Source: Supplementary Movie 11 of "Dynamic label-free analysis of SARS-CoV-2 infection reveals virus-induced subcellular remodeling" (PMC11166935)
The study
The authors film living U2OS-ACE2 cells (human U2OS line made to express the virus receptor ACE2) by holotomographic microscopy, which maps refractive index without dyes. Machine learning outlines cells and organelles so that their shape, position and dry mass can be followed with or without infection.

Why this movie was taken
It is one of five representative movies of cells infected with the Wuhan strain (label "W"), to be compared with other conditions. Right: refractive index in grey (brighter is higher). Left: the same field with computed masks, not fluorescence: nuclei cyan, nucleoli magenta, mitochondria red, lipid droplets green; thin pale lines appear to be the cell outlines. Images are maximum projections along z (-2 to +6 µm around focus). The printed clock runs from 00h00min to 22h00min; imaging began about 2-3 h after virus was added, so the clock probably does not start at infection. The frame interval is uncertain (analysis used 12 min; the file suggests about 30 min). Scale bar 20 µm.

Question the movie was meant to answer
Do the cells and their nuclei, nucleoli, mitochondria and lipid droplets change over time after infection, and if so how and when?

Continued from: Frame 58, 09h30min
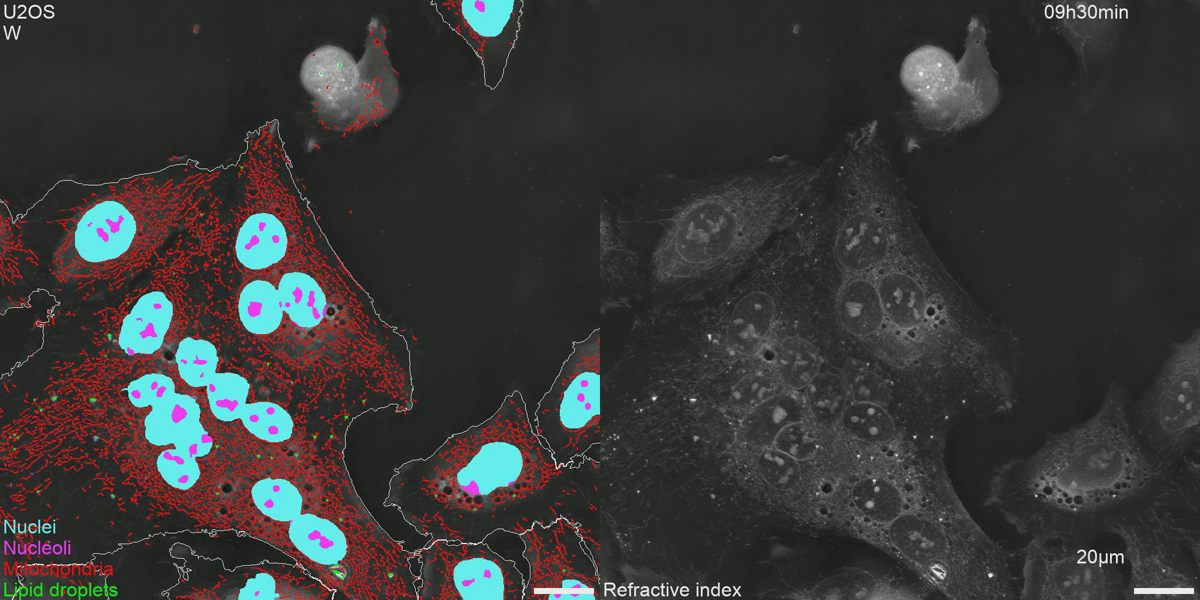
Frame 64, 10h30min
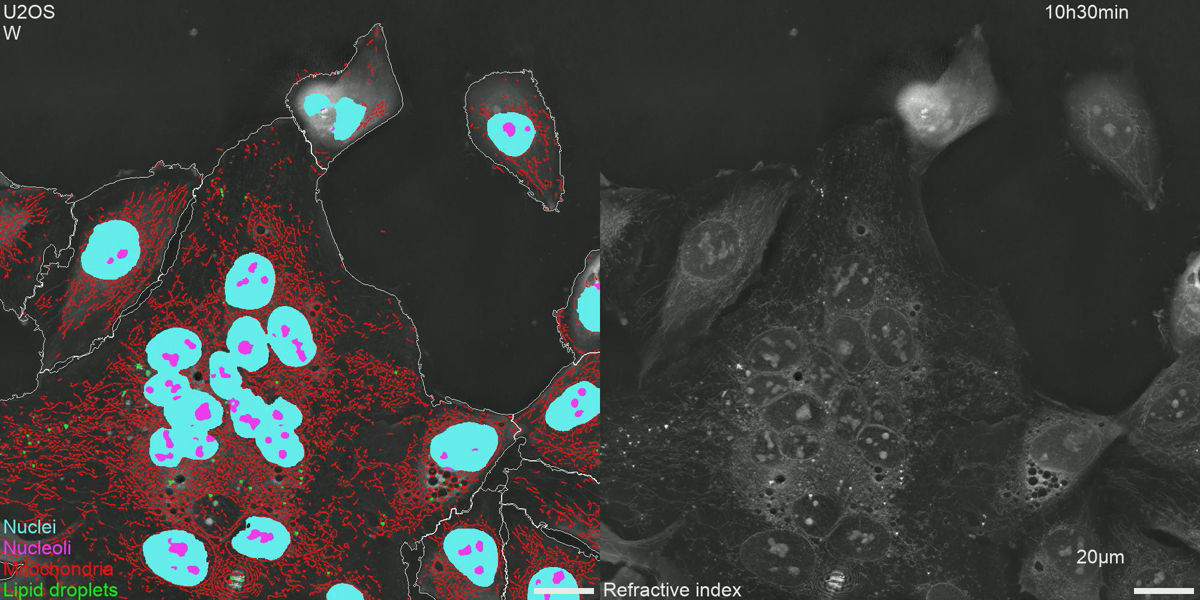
The syncytium now gathers the nuclei it recruited earlier: the three upper nuclei move about 13 µm inward and join the main cluster, while the outer pair shifts by about 20 µm. The cell's margin meanwhile holds or advances, favouring intracellular transport, probably by dynein on microtubules, over whole-cell contraction. One outer nucleus loses its mask, but its rim and nucleolus persist in the refractive index. Nucleoli remain compact and mitochondria threadlike.

Lipid droplets begin to collect beside the nuclei: about five are masked within roughly 10 µm of the main cluster at 09h30 and about 15 from 10h00. They could be newly made, drawn inward with other cargo, or brought in by fused cells.

Fusion probably continues. The lower cell loses its border by 10h00, and its nucleus moves inward. The spreading syncytium also meets the vacuolated right-hand cell, whose border disappears by 10h30; its dense, vacuole-rich body remains distinct, so overlap is possible. The shared outline encloses roughly 15-17 nuclei.

The upper-left cell regains its border and pulls away, so its apparent merger was overlap.

At the top, the sphere is still dense; the nuclear masks over it lack nucleoli and chromosomes are unresolved, so mitosis remains possible but unproven.

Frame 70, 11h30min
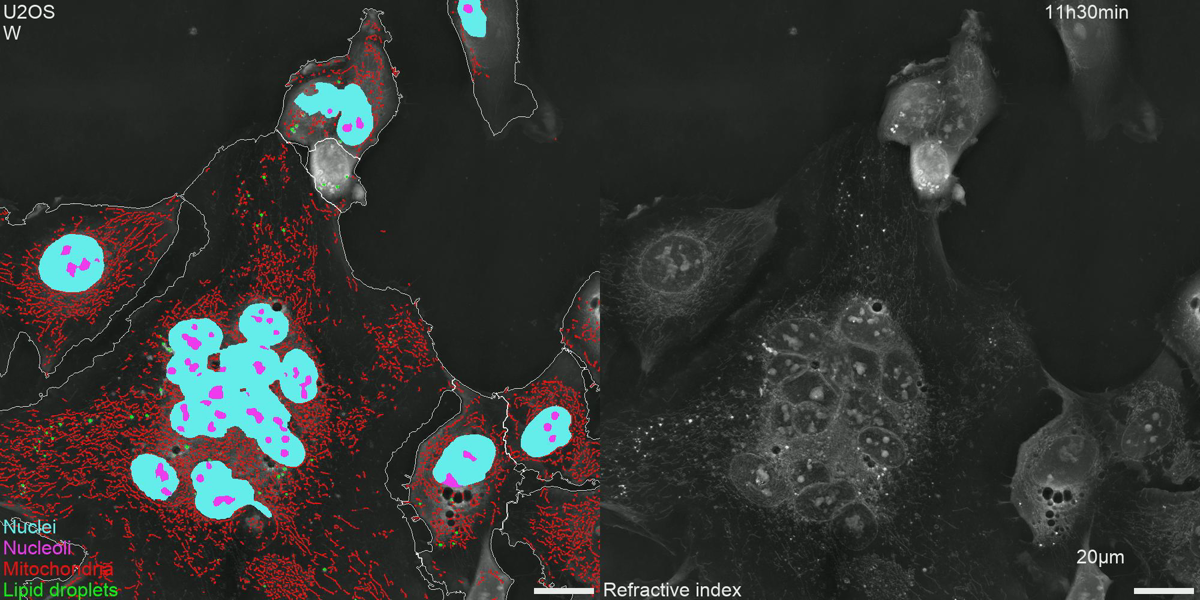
The syncytium now pulls its nuclei into one tight rosette. The lower trio moves nearly 30 µm to the main cluster, whose long axis shrinks from about 90 to under 60 µm, while the cell's broad margin stays spread. This again favours dynein-driven transport toward shared microtubule-organizing centres over whole-cell contraction. Separate nuclear rims remain visible where masks merge, so the nuclei are packed, not fused, and their nucleoli stay discrete. Mitochondrial threads become patchy in the outer cytoplasm, perhaps drawn inward, though thin regions may also be poorly detected.

The vacuolated right-hand cell regains its border by 11h00, so its apparent merger was overlap and should not be counted. Its many small vacuoles give way to fewer, larger ones, probably by coalescence.

At the top, the dense cell becomes two adjoining spheres, each about 14 µm, by 11h00. One then appears to flatten onto its neighbour while the other stays compact. Division is likely, and it is slow: the cell was already a sphere at 09h00, so it stayed round for roughly two hours, against an hour or less in the divisions near the start. Why it lingered cannot be told from density alone.

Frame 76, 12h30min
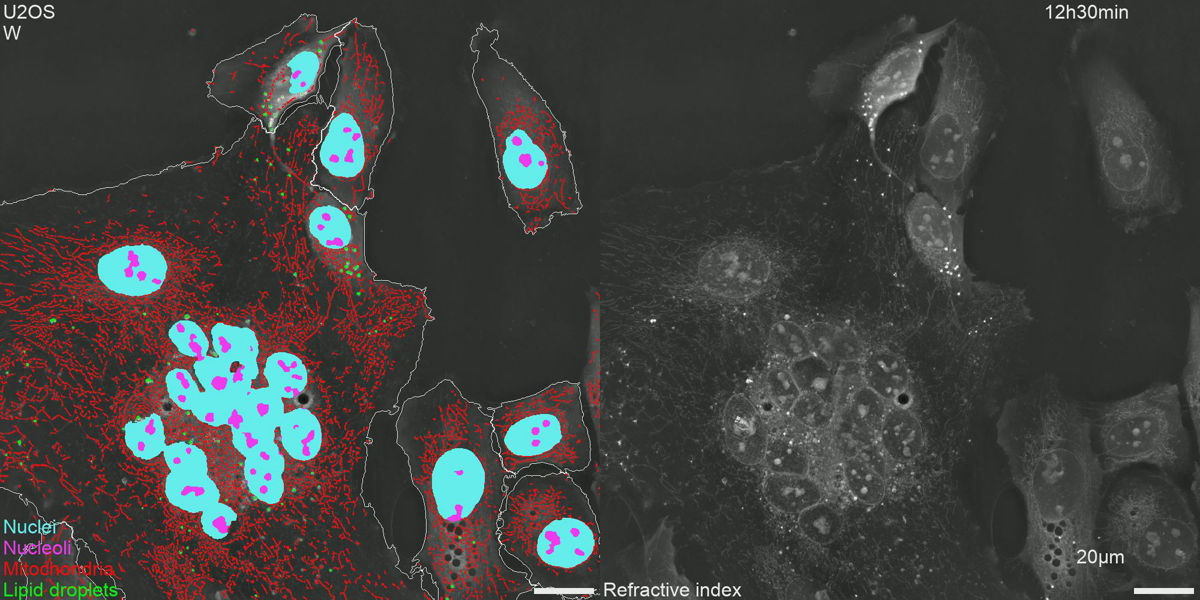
The syncytium now appears to absorb its upper-left neighbour, which it had only overlapped before. The neighbour's border is gone by 12h00, while its mitochondria still form a separate patch. By 12h30 its dense edge has dissolved, threads run across most of the former gap, and its nucleus has moved about 20 µm toward the rosette. This order fits membrane fusion followed by cytoplasmic mixing and nuclear transport, probably by dynein. Its nucleoli persist, and the rosette holds together without tightening further.

At the top, the compact sphere flattens into a nucleolated cell, and the merged body beside it resolves into two mononucleate cells, supporting division. One of these contracts by 12h30 but stays joined by a thin tether to the former sphere; both are rich in granules and probably sisters. The former sphere also shares the syncytium's outline, but its dense body stays distinct, so overlap remains possible.

The vacuolated cell briefly shares an outline with its right-hand neighbour, then regains its border, so they did not fuse.

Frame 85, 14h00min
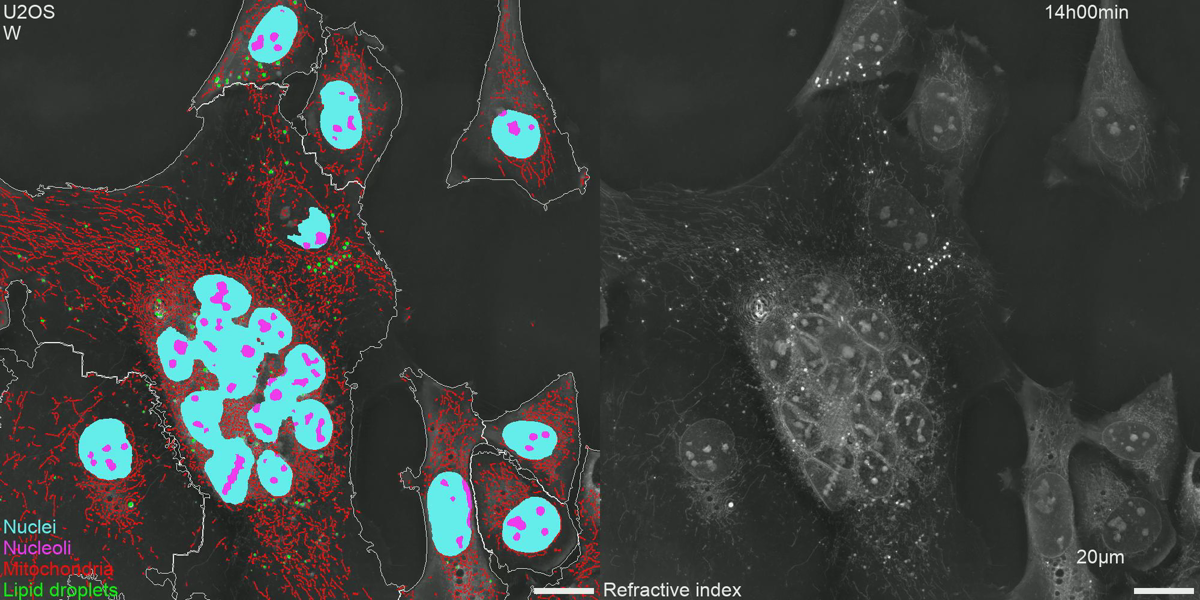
The syncytium completes the upper-left cell's incorporation: its nucleus reaches the rosette by 13h00 and packs against it by 13h30, settling that merger as fusion. Another nucleus arrives from below and joins the lower end, probably also drawn in by dynein, though its cell of origin is unclear. The former sphere now probably fuses too. Its dense edge dissolves and mitochondria spread across its territory, while its droplets stay clustered and its nucleus remains outside the rosette. Its sister withdraws with its border intact.

Lipid droplets become more numerous, with about 30 masked beside the rosette at 14h00 against 20 at 12h30, and over 100 in the field against about 40 at 11h00. The droplet-rich sister cells supply some of these, but the rise beside the rosette comes while the former sphere's own cluster is still apart from it. In other work infected cells make more lipid droplets (PMC9203258), which fits but is not reported here.

The syncytium's left side meanwhile pulls in to a steep, dense edge beside the rosette by 13h30, suggesting local cortical contraction. That edge softens by 14h00. A very flat cell occupies this flank but retains a border and its own nucleus, so contact has not become clear fusion. Nuclear rims and discrete nucleoli persist, and mitochondria remain threadlike, dense around the rosette.

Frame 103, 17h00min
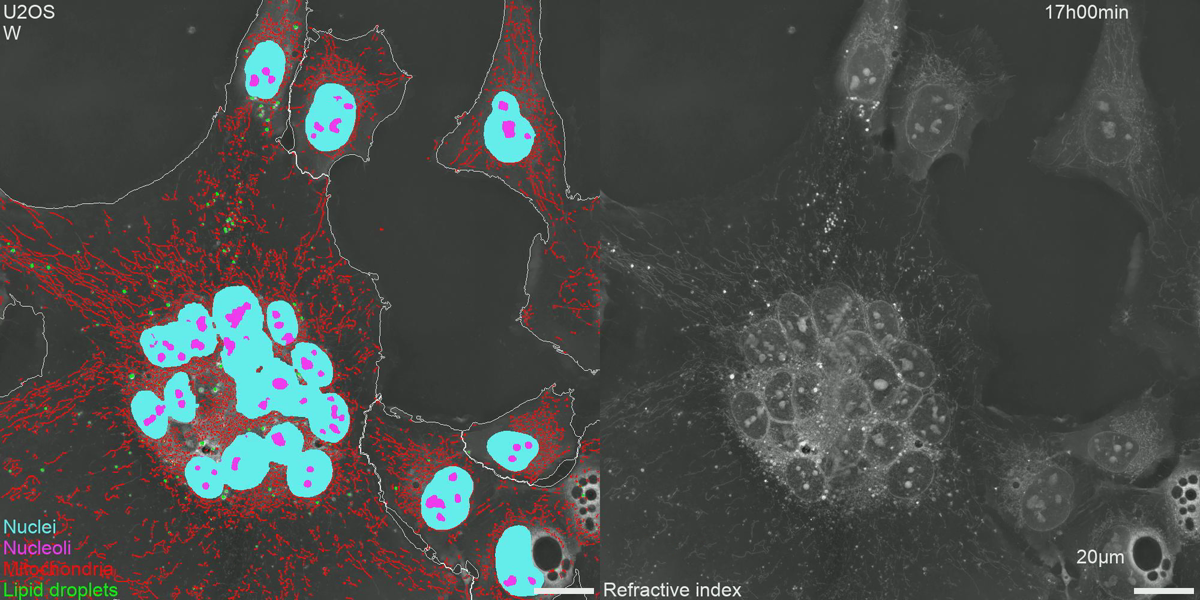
The syncytium completes two more mergers and reorganises its nuclei into a ring. The flat left-hand cell loses its border by 14h30, when its nucleoli persist despite the missing nuclear mask. Its nucleus then travels about 30 µm and docks by 15h30, so that contact did become fusion. The former sphere's nucleus docks by 16h00, confirming its fusion too.

From 15h00 the rosette rounds and opens, with nuclei bordering a granular centre. Pooled centrosomes and Golgi may occupy it, and dynein could hold nuclei around such a hub, but nothing here labels them. Dense mitochondrial masks there may include other vesicles, while outer mitochondria form long, roughly radial threads. Lipid droplets stay abundant beside the rosette, 30-40 masked throughout. Nuclear rims and nucleoli remain distinct.

The droplet-rich upper cell loses its border, and droplets trail toward the syncytium, but its dense body persists, so fusion is only possible. The right-hand cells briefly share the outline at 16h30, then regain a border. Near them, a vacuole about 10 µm wide indents a nucleus, so membrane traffic is disturbed in a cell outside the syncytium; uninfected cells in companion movies form large vacuoles too, so this need not be viral.

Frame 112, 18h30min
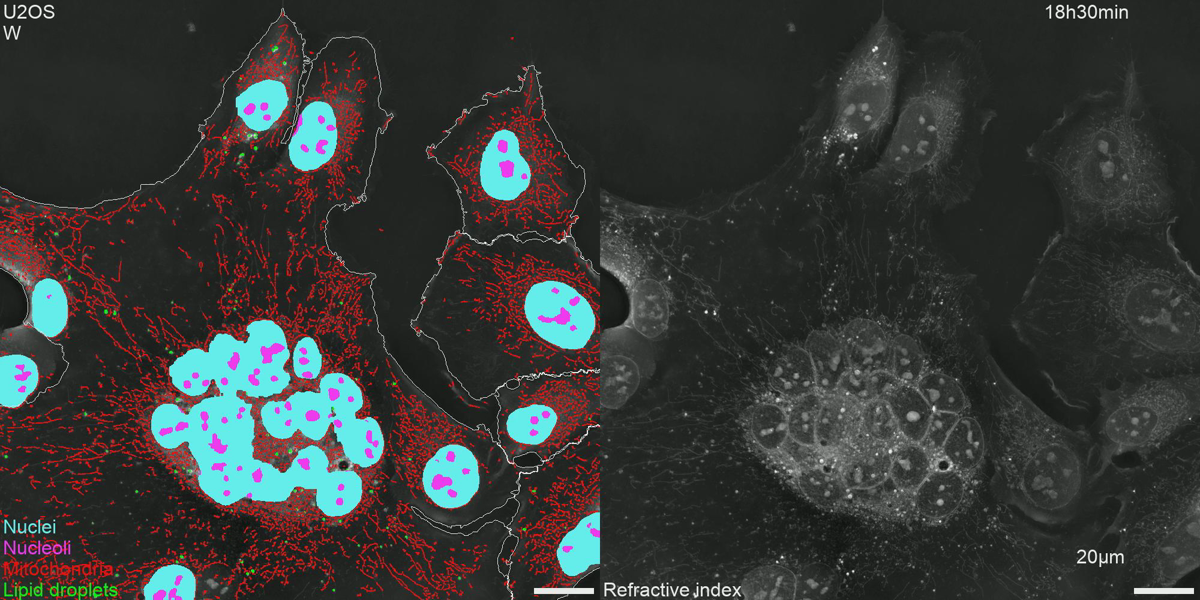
The syncytium presses against its right-hand mononucleate neighbour, but overlap is likelier than fusion. That cell's border is gone by 17h30 and mitochondrial threads lie across the former gap, yet its body stays denser than the syncytium and by 18h30 still ends in a sharp, dense crescent. Its nucleus has barely moved; instead the rosette shifts toward it, narrowing their separation from roughly 24 to 14 µm.The adjacent vacuole-bearing cell keeps a border as it nears the edge of the field.

Fusion with the droplet-rich upper cell now looks likelier: its trailing tip retracts and its nucleus moves about 12 µm toward the syncytium, although its dense body persists. Its companion loses its lower border only at 18h30, so overlap remains possible there, as it does for a newly visible nucleus on the left flank.

The ring was transient: nuclei now crowd much of its granular centre, though rims and nucleoli stay distinct. Meanwhile a large mononucleate cell on the right withdraws its lamella, then re-spreads with its border intact, so some cells nearby remain unfused and motile.

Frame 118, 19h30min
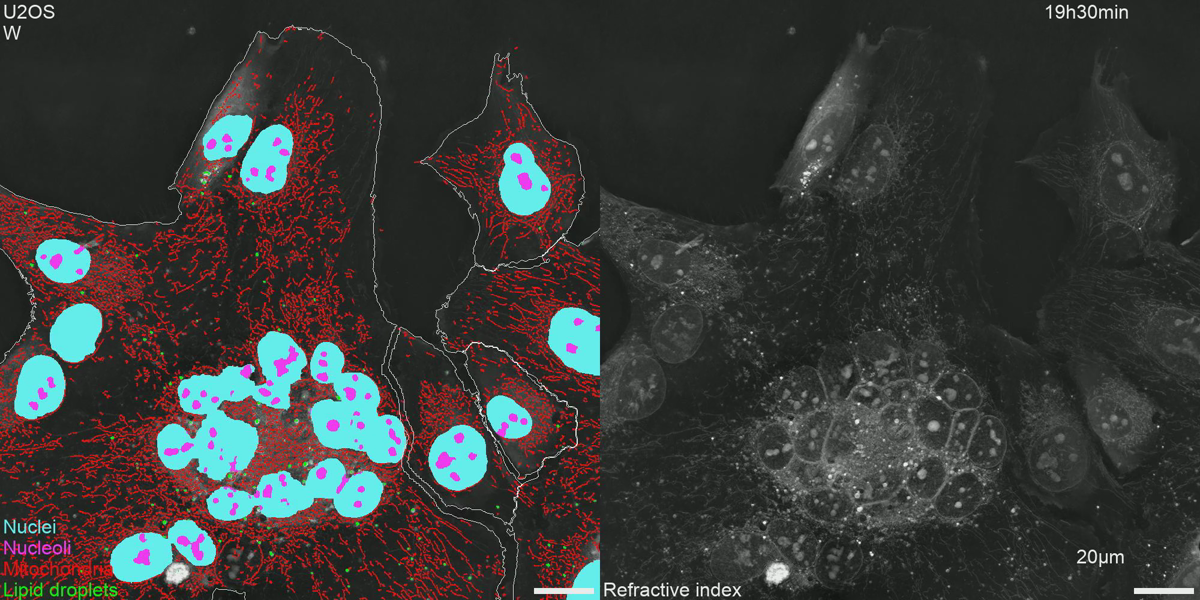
The syncytium now gathers new partners on three sides while its central hub reopens. On the left, the dense cell's border persists at 19h00 but is gone by 19h30, leaving three nuclei in the shared outline. One enters from the field edge with a dense mitochondrial patch and moves about 20 µm inward in half an hour, probably dynein-driven after spike-ACE2 fusion, although overlap isn't excluded. Above, the droplet-rich cell's companion flattens, its lower edge dissolves and mitochondria spread across it, so fusion now looks likely. Its nucleus and the droplet-rich cell's shift together by 15-18 µm, but the latter's body stays dense and sharp-edged. Below, two nucleolated nuclei approach the rosette beside a dense body, possibly a dead-cell fragment.

The rosette nuclei again border a granular centre, so the ring recurs rather than simply collapsing; nucleoli and threadlike mitochondria persist. The right-hand neighbour shows a complete border again at 19h00 and keeps it, so its contact with the syncytium was overlap.

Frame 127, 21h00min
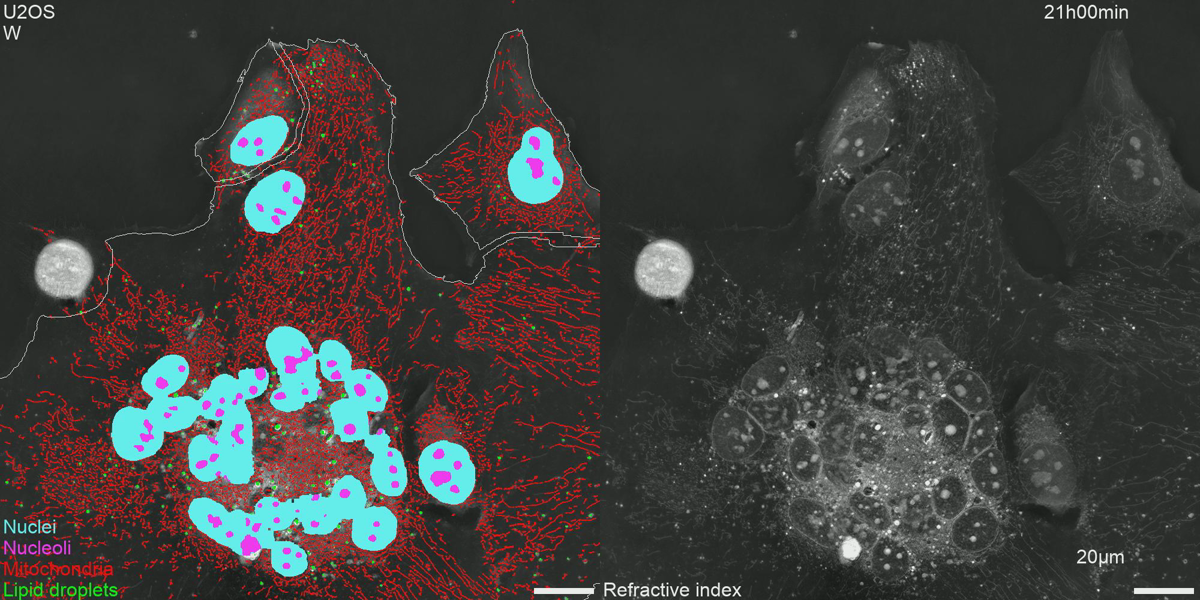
The syncytium's left flank now contracts, delivering its three outlying nuclei to the rosette and so settling that merger as fusion. They drift slowly until 20h30, then travel about 30 µm in half an hour as the margin retracts. A fibre there, probably surface debris, moves almost as far in the same direction, so actomyosin contraction or cortical flow probably adds to the dynein transport I favoured. From below, two nuclei dock by 20h30, with the dense fragment following. The ring persists around its granular hub; nucleoli remain discrete and mitochondria threadlike. Lipid droplets accumulate further around the enlarged rosette and inside its hub, from about 40 masked at 19h30 to over 60 by 20h30, partly because the rosette itself has grown.

Above, the companion's nucleus moves about 14 µm inward, strengthening the case for fusion, but the droplet-rich cell regains a border, so it probably only overlapped. On the right, two cells lose their borders by 20h30; one nucleus apparently leaves the field, while the other's body stays dense and sharp-edged, leaving overlap possible.

A dense sphere, about 20 µm wide, appears at the retracted margin by 21h00; mitosis, detachment and death are all possible.

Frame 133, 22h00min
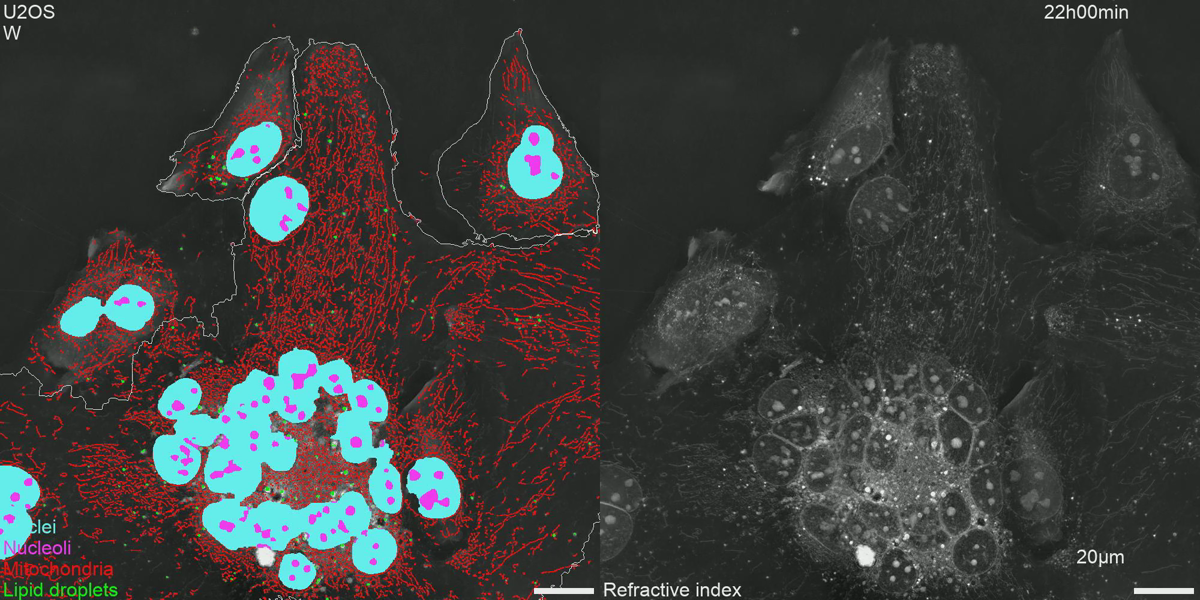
The dense sphere beside the syncytium was most likely a mitotic cell. It elongates with two separate nuclear masks by 21h30, then flattens by 22h00 into an oval body with mitochondrial threads, two nuclei about 16 µm apart and nucleoli re-forming in at least one. That argues against death. No furrow is visible between the nuclei, so abscission may be pending or cytokinesis may have failed. The pair stays outside the syncytium's outline, so division continues beside it.

The syncytium packs its left nuclei roughly 13 µm inward while its right side barely shifts, and they fill part of the granular hub, probably through continued dynein pull. Rims and nucleoli stay discrete, and mitochondria stay threadlike though sparse in the outer left cytoplasm. On the right, the border stays absent and no cell edge remains between the syncytium's upper lobe and the broad flat lamella, where long mitochondrial threads and droplets run across, so that lamella has probably merged. The dense right-hand body below it remains distinct, and the droplet-rich cell keeps its border. Two nucleolated nuclei enter from the left, with no visible border yet, so fusion or overlap is open.

Over 22 hours, the clearest changes are cell fusion, nuclear gathering and a build-up of lipid droplets around the clustered nuclei, from almost none beside the first cluster to about 60, without visible collapse of nucleoli or mitochondria.

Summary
U2OS-ACE2 cells begin flat, motile and mononucleate, and several divide by 03h30-04h30. At 05h00-05h30, lower neighbours, probably including two recent daughter cells, lose their borders and share about six nuclei. The likely mechanism, known from other work (PMC10507024), is that an infected cell displays spike, which binds ACE2 next door and fuses the membranes. Each merger could enlarge the spike-bearing surface. The syncytium reaches roughly 13-14 nuclei by 09h30 and probably about 20 or more by 22h00, though crowding limits the count. Mixing follows an order: borders vanish, mitochondria spread across the former gap, then nuclei travel inward, probably by dynein, sometimes helped by cortical contraction. Nuclei form a tight rosette by 11h30 and a ring around a granular hub from about 15h00, which partly fills and reopens later. Lipid droplets gather beside the rosette from about 10h00 and keep increasing. Nuclear rims and nucleoli stay distinct and mitochondria threadlike. Contact does not guarantee fusion: several apparent mergers proved to be overlap, and some neighbours stay mononucleate.

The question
Largely yes for cells, nuclei and droplets. Separate cells at 00h00 become a multinucleate cell at 05h30, about a dozen nuclei in groups at 09h30, a ring at 17h00 and a packed rosette at 22h00. The first clear fusion comes about 7-8 h after virus was added. Lipid droplets rise from about 7-10 masked per 1000 µm² of nuclear area in most frames before 09h00 to 20-24 by 14h00, and stay near 20 or above in most later frames. Some arrive in droplet-rich cells that join or touch the syncytium. Two uninfected companion movies stay at about 10 or below, and two of virus-free Syncytin-1 syncytia show no rise as cells fuse, so fusion alone does not explain it. A second Wuhan movie shows a late rise after its cells fuse. This fits infection-induced droplets in other cells (PMC9203258, PMC7773323), but the masks count droplets, not virus. Mitochondria redistribute with the merged cytoplasm, and by 17h00 form long, roughly radial threads without visible fragmentation. Nucleoli show no consistent loss: their masks cover about 10% of the nuclear area in the cluster throughout. Vacuoles also occur in uninfected cells. Without dry-mass measurements, smaller changes remain open.

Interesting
Syncytial nuclei surround a dense granular hub at 17h00 and 22h00. Syncytin-1 syncytia also pack their nuclei, with a less pronounced dense centre, so gathering needs no virus; whether infection enlarges the hub is a guess. It may hold pooled centrosomes, Golgi, droplets or viral replication membranes. Pericentrin, Golgi and double-stranded RNA staining, plus acute dynein inhibition or nocodazole, in both kinds of syncytium, would test this.

Droplets build up beside the rosette hours after the first fusion. They may be newly made, transported inward or inherited from fused cells. I am fairly sure of the rise, less of its source. Tracking a lipid dye with and without a droplet-synthesis inhibitor, in infected and Syncytin-1 cells, would separate these.

I saw no syncytial nucleus enter mitosis, although nearby mononucleate cells probably divided around 11h00 and 21h30, the first after about two hours as a sphere. Fusion or infection may block the cell cycle, but crowding could hide divisions and time is short; confidence is low to moderate. FUCCI or EdU, comparing infection with spike expression alone, would separate these causes.

